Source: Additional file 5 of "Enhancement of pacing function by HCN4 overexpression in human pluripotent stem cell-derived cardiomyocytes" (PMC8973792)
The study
The authors insert the human gene HCN4, which encodes a pacemaker-current channel, into the AAVS1 locus of human induced pluripotent stem cells (iPSCs), turn these into cardiomyocytes, and compare them in culture with cardiomyocytes that do not overexpress HCN4.

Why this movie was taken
It shows the comparison cells, non-overexpressing iPSC-derived cardiomyocytes, on day 27 of differentiation; a companion movie shows HCN4-overexpressing cells. The control line is presumably the one carrying the same EGFP construct without HCN4, but the caption does not say so. For beating counts, purified cardiomyocytes were plated on a laminin-fragment coating (iMatrix-511), kept for 4 days and watched for 15 s with an optical microscope. No drug is mentioned for this movie. It is a single transmitted-light view (phase contrast by appearance) with no fluorescent marker shown. The frames carry no clock or scale bar; frame interval and scale are not stated.

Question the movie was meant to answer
Do these control cells contract without stimulation and, if so, how often and in which parts of the field?

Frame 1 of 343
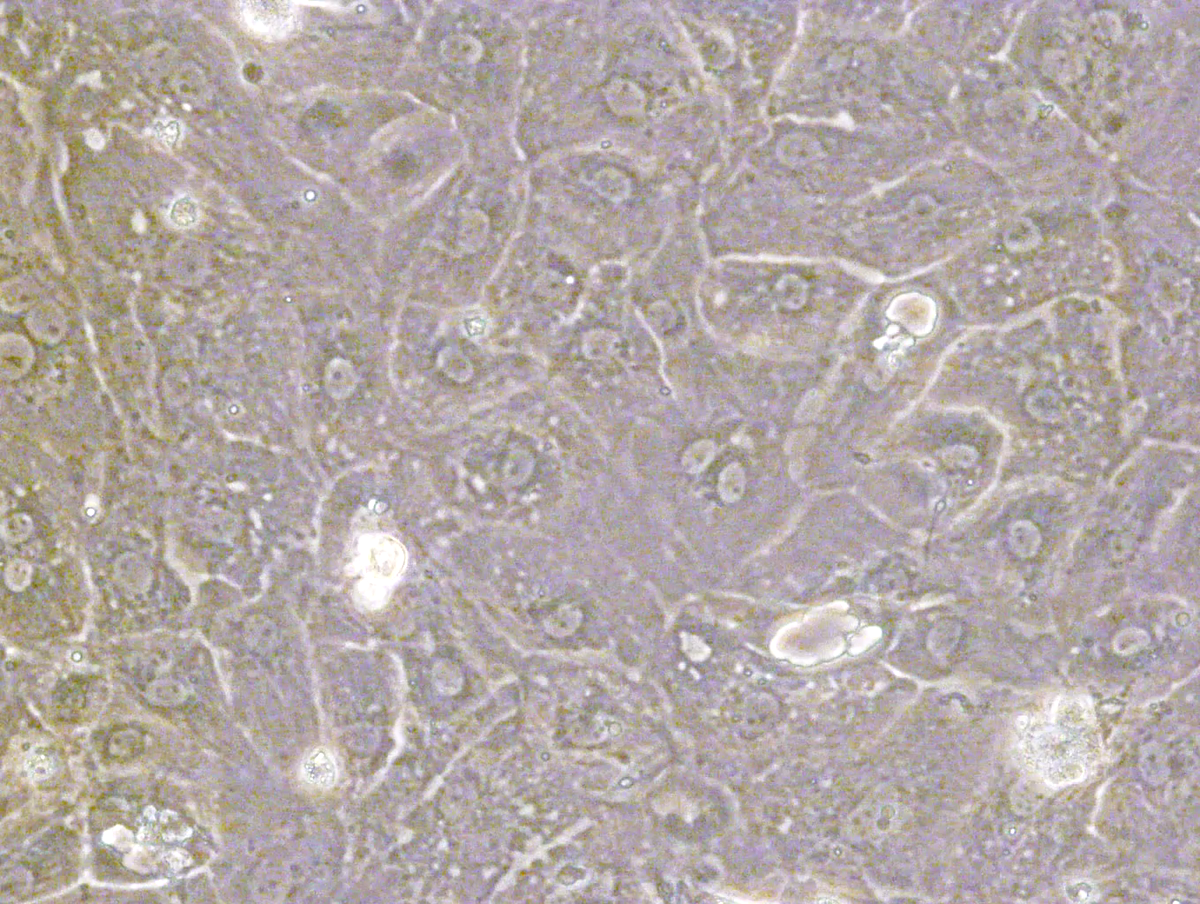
These human iPSC-derived cardiomyocytes form a nearly continuous sheet of flat, spread cells, gripping the laminin-coated surface and meeting along phase-bright borders. Many show an oval nucleus with nucleoli and a granular zone around it, and in places two nuclei lie close enough together to suggest a binucleate cell. Faint parallel streaks in some cells are probably myofibril bundles, though sarcomeres are not resolved. The highly refractile, rounded clumps on the sheet are probably dead or poorly attached cells, which could serve as passive markers if the layer beneath them pulls.

In other work, immature iPSC-cardiomyocytes often fire on their own: weak inward-rectifier potassium current leaves the resting potential unstable, while pacemaker current through native HCN channels and calcium cycling from the sarcoplasmic reticulum drive it to threshold. Calcium entering through L-type channels then triggers further calcium release and sarcomere shortening, and gap junctions can pass the impulse between neighbours.

The movie tests how far this native machinery goes without added HCN4: whether the cells beat unstimulated, how often, and whether together or in patches. For now the sheet looks attached and largely intact, but a single frame cannot tell a relaxed cell from a contracted one.

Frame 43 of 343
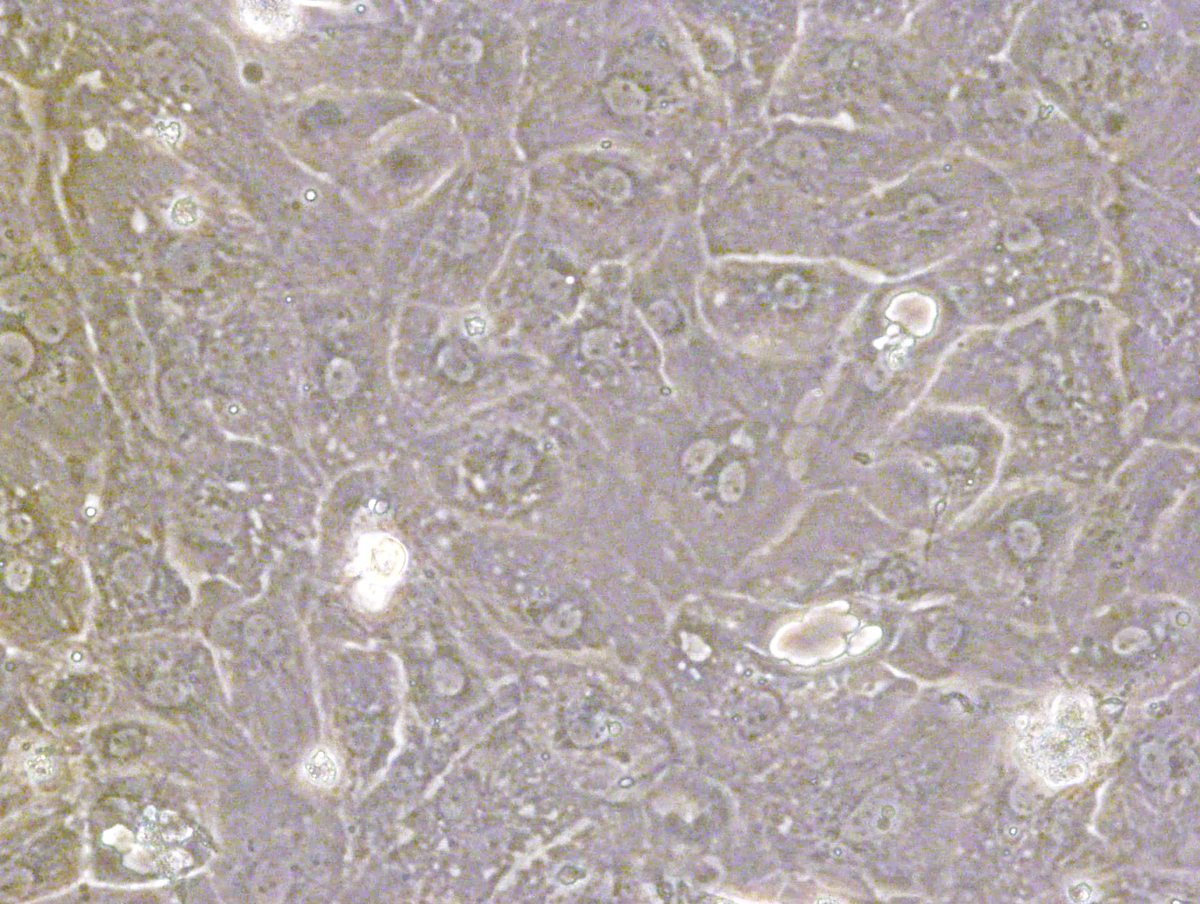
The cardiomyocytes show no clear contraction over this interval. The sheet appears to be at rest, since nuclei, shared borders and the refractile clumps that would be dragged by a pull beneath them all keep their places relative to one another. The faint changes in the granular cytoplasm are no larger than image noise and show no coordinated shortening and recoil.

If the whole movie spans the stated 15 s, this stretch covers a little under 2 s. That would fit a long diastolic pause, with cytosolic calcium probably low and any native pacemaker current not yet bringing the membrane to threshold. It would fit equally well with cells that do not fire at all, or with beats too weak or brief to detect here. Stillness reports mechanics only, so it does not rule out small electrical or calcium events. The control cells' rate, and whether they beat at all, remains open.

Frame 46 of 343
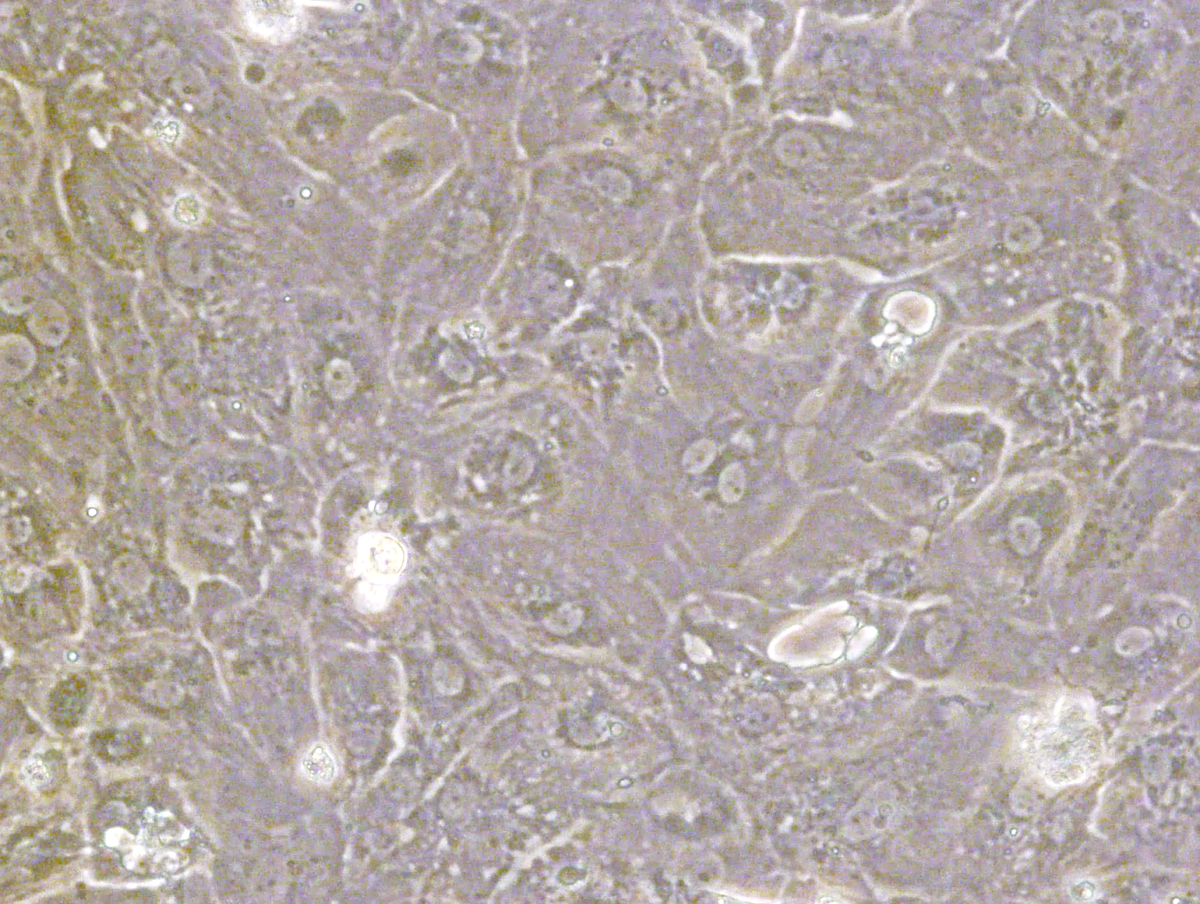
The cardiomyocytes are contracting, the first clear beat in these notes, and no stimulation is mentioned. In cells across nearly the whole sheet, the granular cytoplasm around the nucleus bunches into coarse, dark relief that partly hides some nuclei. The change is strong near the lower left, at the left edge and near the top centre, and the granules beside one nucleus toward the right draw into a radiating pattern. Refractile particles and clumps shift by small amounts in different directions, as expected if neighbouring cells pull on the layer beneath them.

The contrast change probably comes from cells thickening as their sarcomeres shorten, which alters phase and focus. Underneath, an action potential has probably opened L-type channels and triggered sarcoplasmic calcium release. The last resting view dates from frame 40, so if the movie spans 15 s the onset took no more than about 0.3 s, fast enough for excitation-contraction coupling and too fast for crawling.

Widely separated cells respond within that one step, suggesting gap-junction spread, though no starting site is resolved. In other work stem-cell-derived cardiomyocytes conduct at about 5 cm/s [PMC9031673], so an impulse would cross about a millimetre in some 20 ms, well inside one step. The central cell with paired nuclei barely deforms; it may contract weakly or be held by balanced tension. The earlier stillness now reads as diastole, not an inability to beat.

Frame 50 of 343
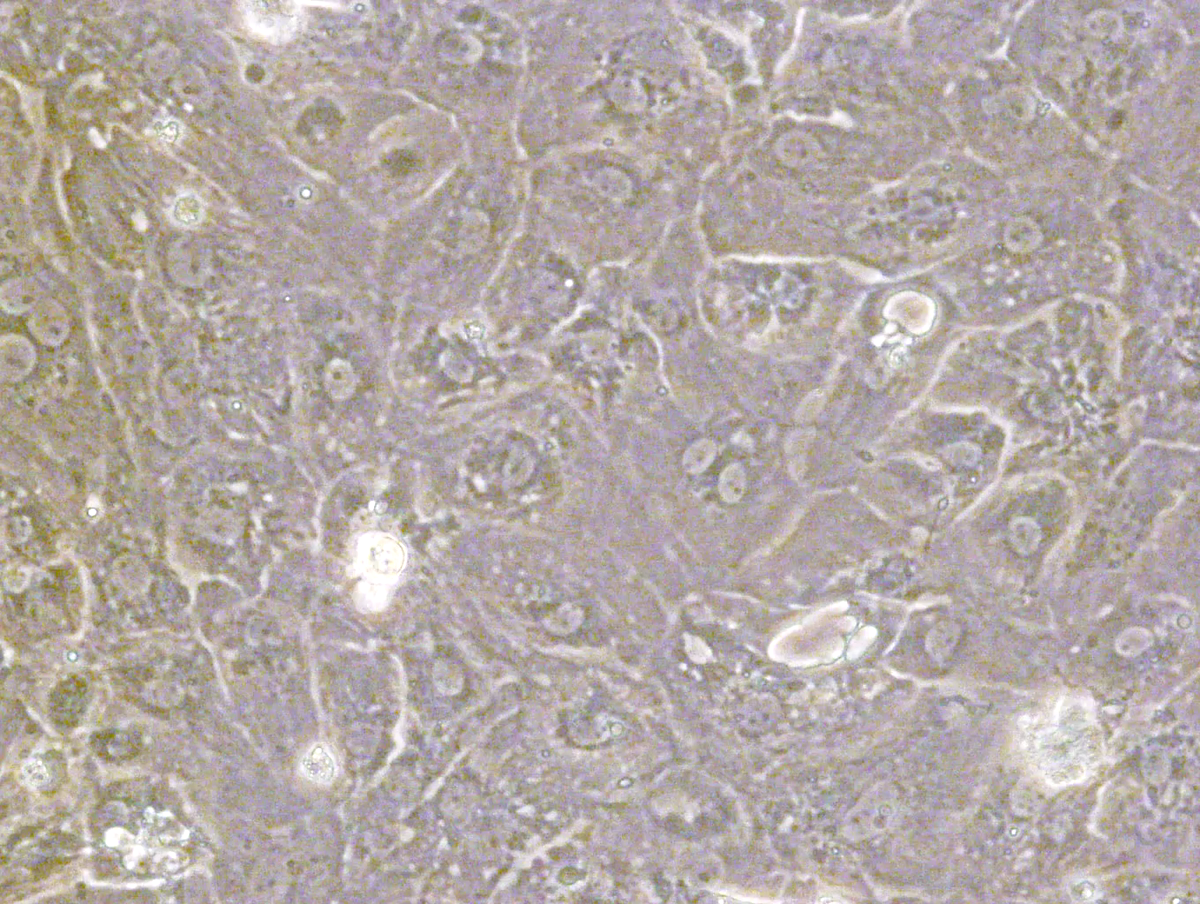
The cardiomyocytes cannot be followed further here, because the file shows the contracted view of frame 46 again with no fresh picture. The coarse relief around many nuclei, the shifted clumps and the undeformed central cell with paired nuclei therefore describe the same instant of the beat, not a measured hold.

Biologically, the sheet is probably still near peak contraction, since this stretch is under 0.2 s if the movie spans 15 s. Calcium is probably still bound to troponin, with cross-bridges holding tension against the laminin attachments. In other work, iPSC-cardiomyocyte action potentials and twitches often last a few tenths of a second or longer, limited by slow repolarization and by calcium removal through SERCA and sodium-calcium exchange.

Recoil is the missing test. If the relief fades and displaced particles return, the beat reading stands; if it simply persists, a change of focus would become the likelier explanation. Rate and relaxation speed cannot be judged yet.

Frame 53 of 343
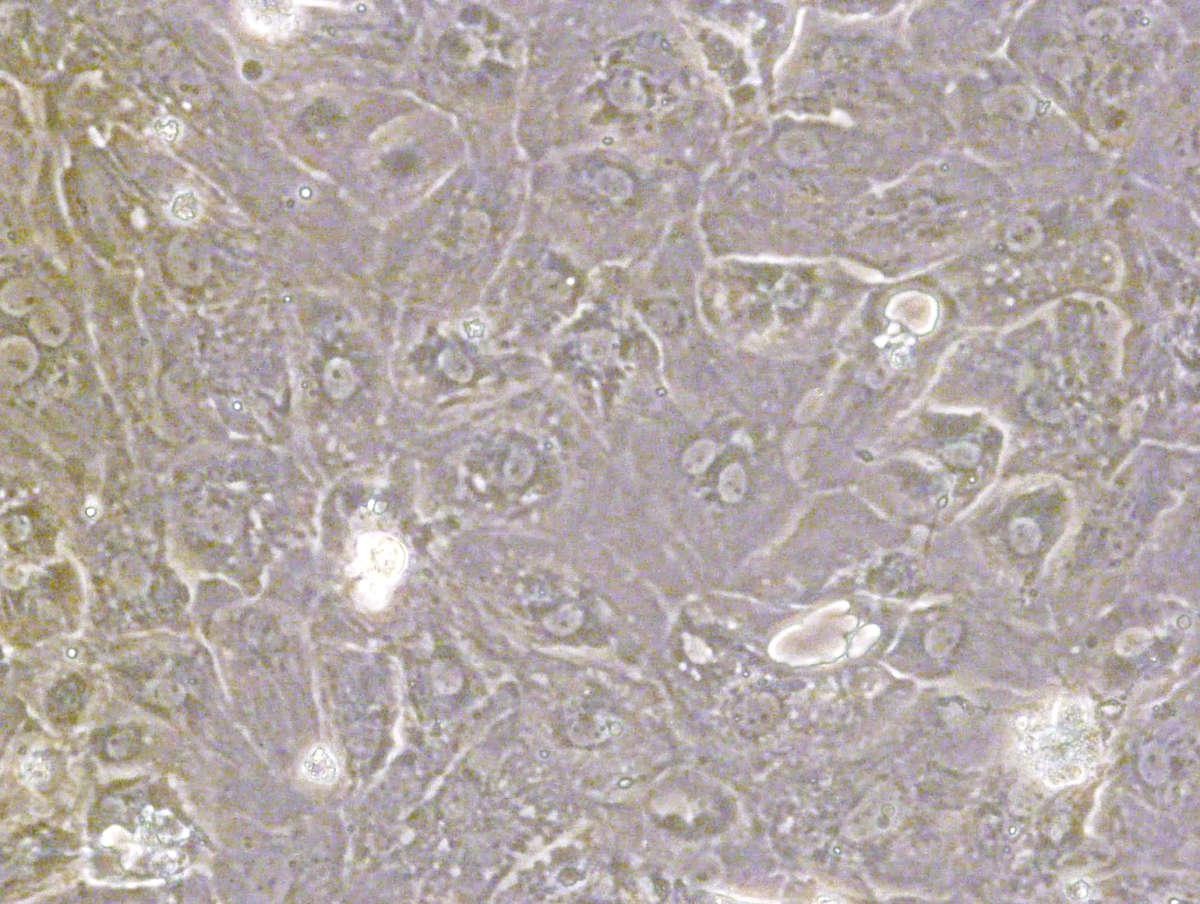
A few cardiomyocytes start to let go while most of the sheet stays contracted or tightens further. The cell toward the right loses much of the radiating relief beside its nucleus, the lower right corner cell smooths, and the spindle-shaped cell above the rounded refractile body flattens. The large clump beside the corner cell, first drawn toward that cell, now slides back and sideways. This is the first recoil, so the beat reading is stronger, and because neighbouring structures move in different directions, stage drift cannot explain it.

Over the same step the relief strengthens in cells near the top centre, at the left edge and around the refractile clump at the lower left. Across the sheet as a whole, contraction has not lessened. The early cells are probably past peak calcium, with SERCA and sodium-calcium exchange lowering it. The late ones may release calcium more slowly, shorten more slowly or have been activated later, and their pull may help stretch the early cells back.

The two views are about 0.3 s apart if the movie spans 15 s, so the lag between groups is known only to that precision. Beat rate still needs a second contraction.

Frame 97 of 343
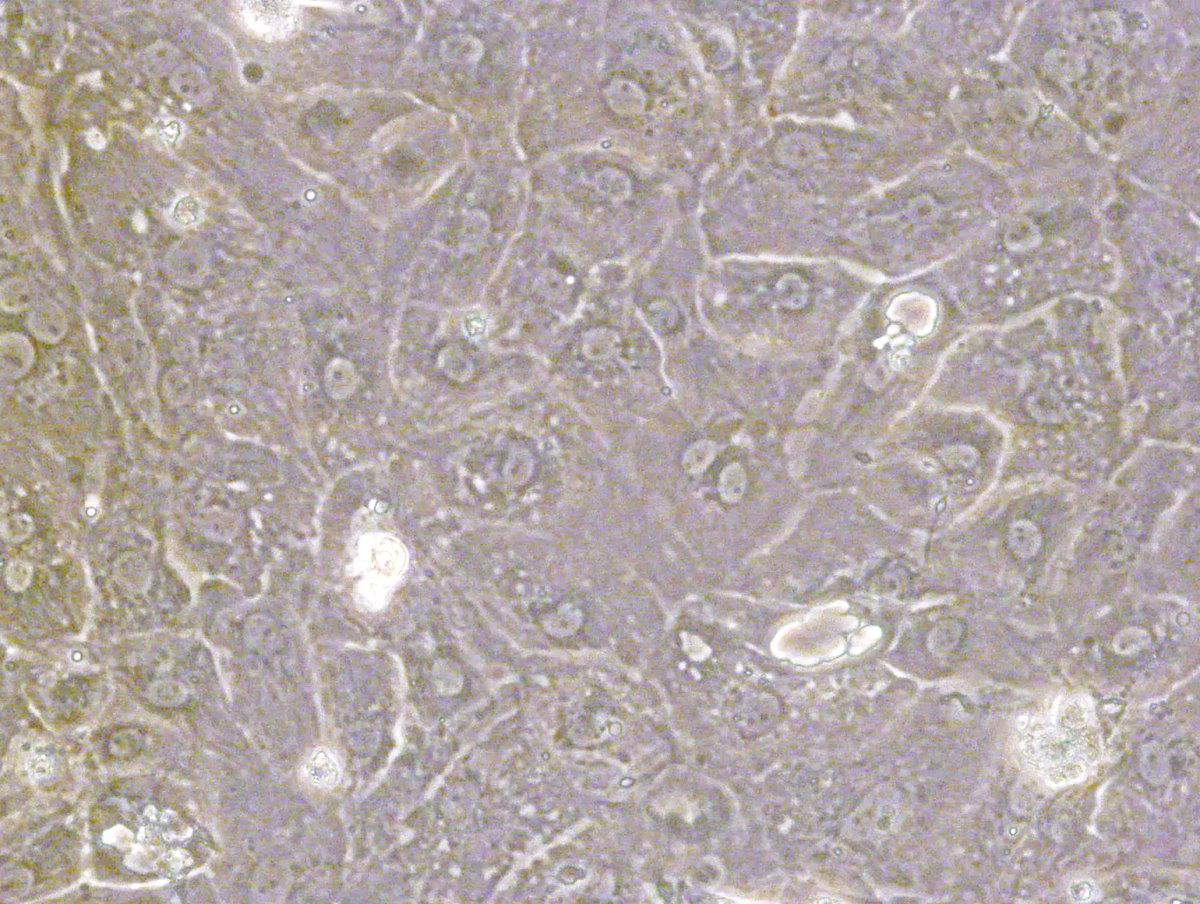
The cardiomyocytes hold the contraction, then relax and return to diastole. Over the sheet as a whole the shortened state changes little through about frame 66, then most of it falls away in one step by frame 72, when relief fades from the star-shaped cell above the central paired nuclei and from the cells near the top centre. Relaxation is staggered around that. The cells around the lower-left clump start to open by frame 59 and the left-edge cells by frame 66, whereas a band along the bottom of the sheet stays deformed until about frame 78. Late relaxation near the top centre matches the late strengthening seen there, so these cells are probably shortening themselves and not merely being deformed.

If the movie spans 15 s, the contraction lasted roughly 1.2–1.7 s, longer than the few tenths I suggested, and this hold is spread over several fresh views. Prolonged action potentials, slow calcium removal by SERCA and sodium-calcium exchange, or cool conditions could explain it.

From frame 78 to 97 the sheet is quiet, with no second beat, so native pacemaking has not triggered another contraction in nearly a second. Rate remains unmeasured.

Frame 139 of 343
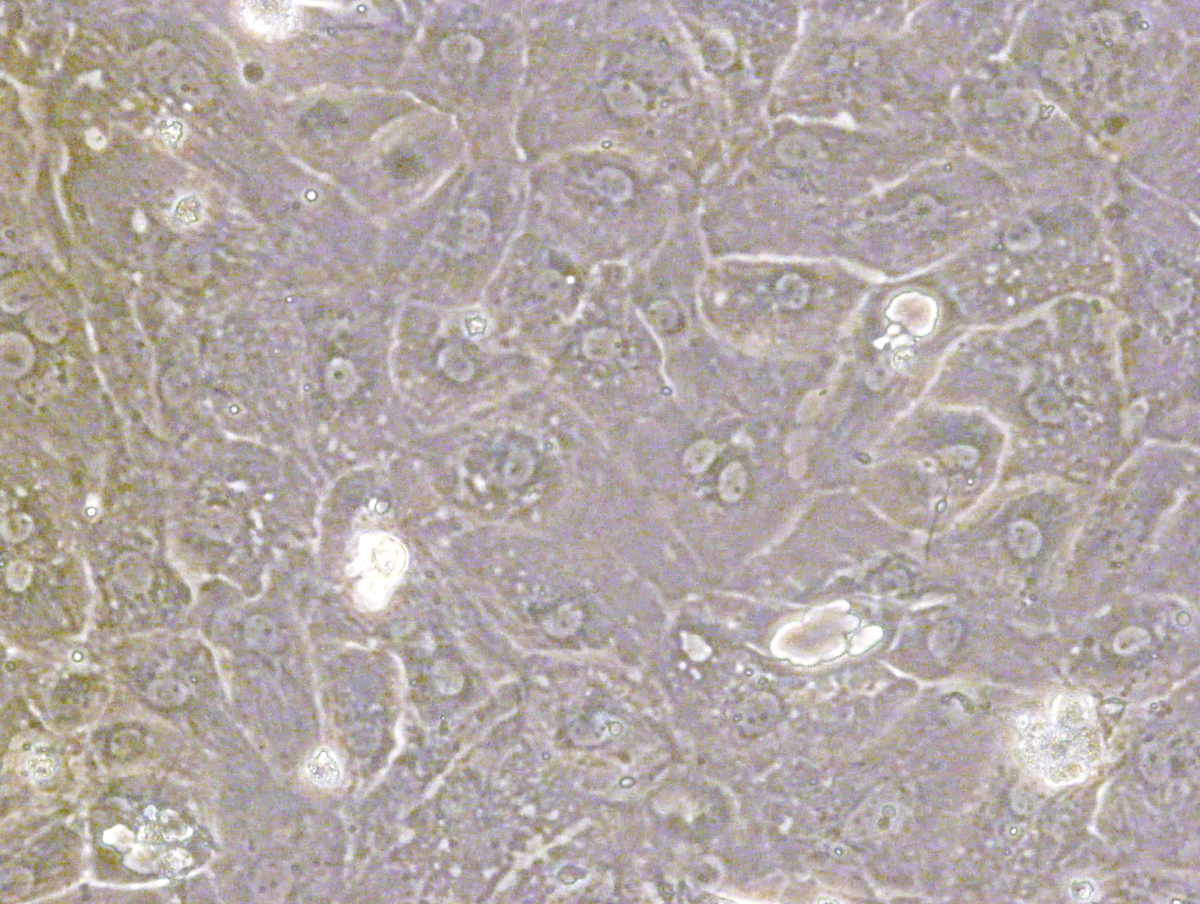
The cardiomyocytes make no second beat and show no local twitch. They stay in diastole: borders, nuclei and the large refractile clumps keep their places, and the cells that shortened most in the first beat remain flat around clear nuclei. Near the clump to the right of centre, the granules and elongated bodies are unchanged from one view to the next. Small differences in how crisp some nuclei look are no larger than elsewhere at rest. The only clear motion is a slow creep of a few loose refractile bodies on the left side, which continues without any contraction and so reports drifting debris more than cell pull.

If the movie spans 15 s, about 4 s have passed since the first contraction began, so native pacemaking looks slow here. Native HCN current may be small or may not bring the membrane to threshold often, but membrane voltage is not measured. One beat gives no rate, only a long interval so far.

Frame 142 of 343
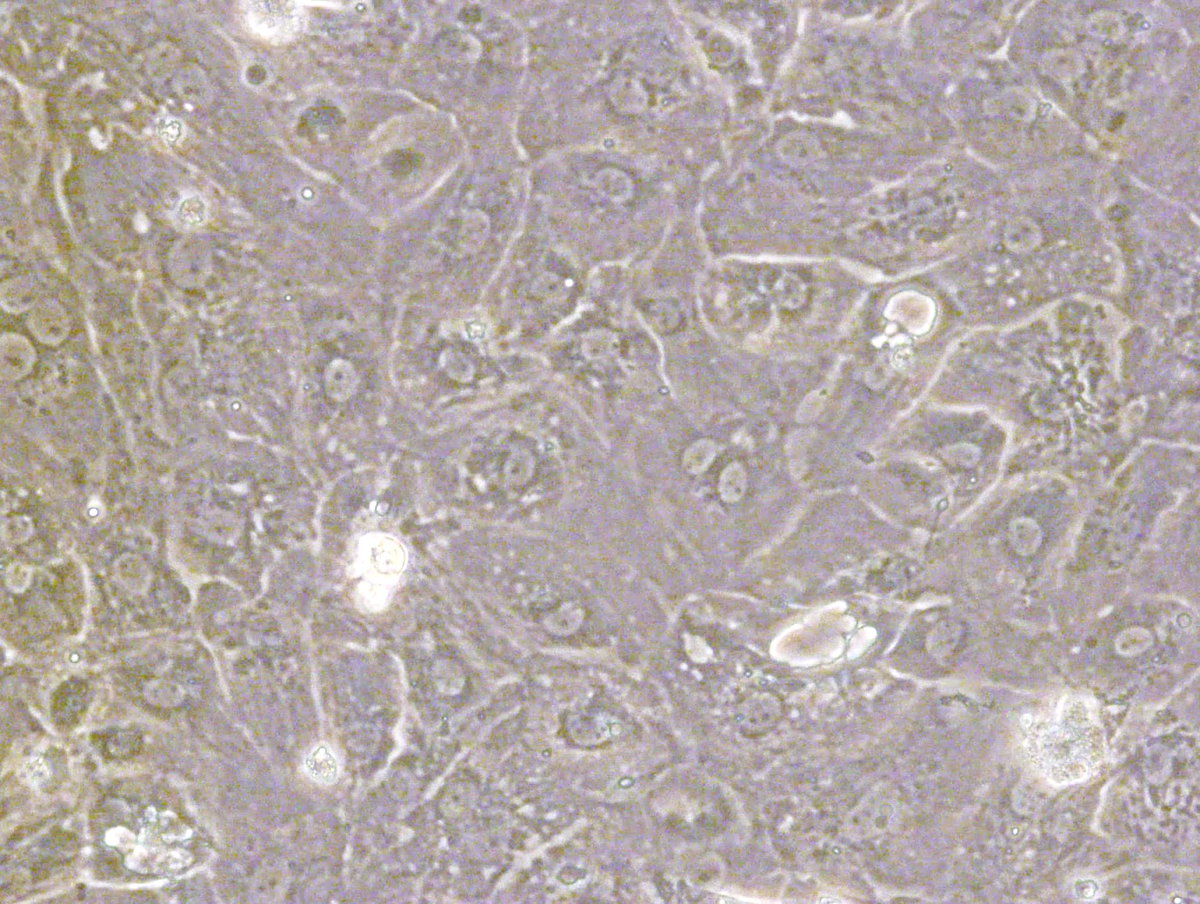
The cardiomyocytes contract a second time, again with no stimulation mentioned. Across the sheet the cytoplasm around many nuclei bunches into coarse, dark relief, most strikingly in a cell toward the right, where it radiates around the nucleus, and in another at the lower right corner. The large clump beside that corner cell is drawn toward it. Smaller shifts in other directions appear in cells at the upper left and around the lower-left clump, as local pulling would predict.

The two onsets are first seen at frames 46 and 142, about 96 frames apart. If the movie spans 15 s, that is about 4.2 s, or roughly 14 beats per minute, though one interval cannot show regularity. The cells reach threshold slowly but recruit widely separated neighbours within one refreshed view, about 0.3 s, so the limit here is probably pacemaking rather than coupling.

The central cell with paired nuclei again barely deforms, which makes weak contractility or balanced tension a consistent trait of that cell.

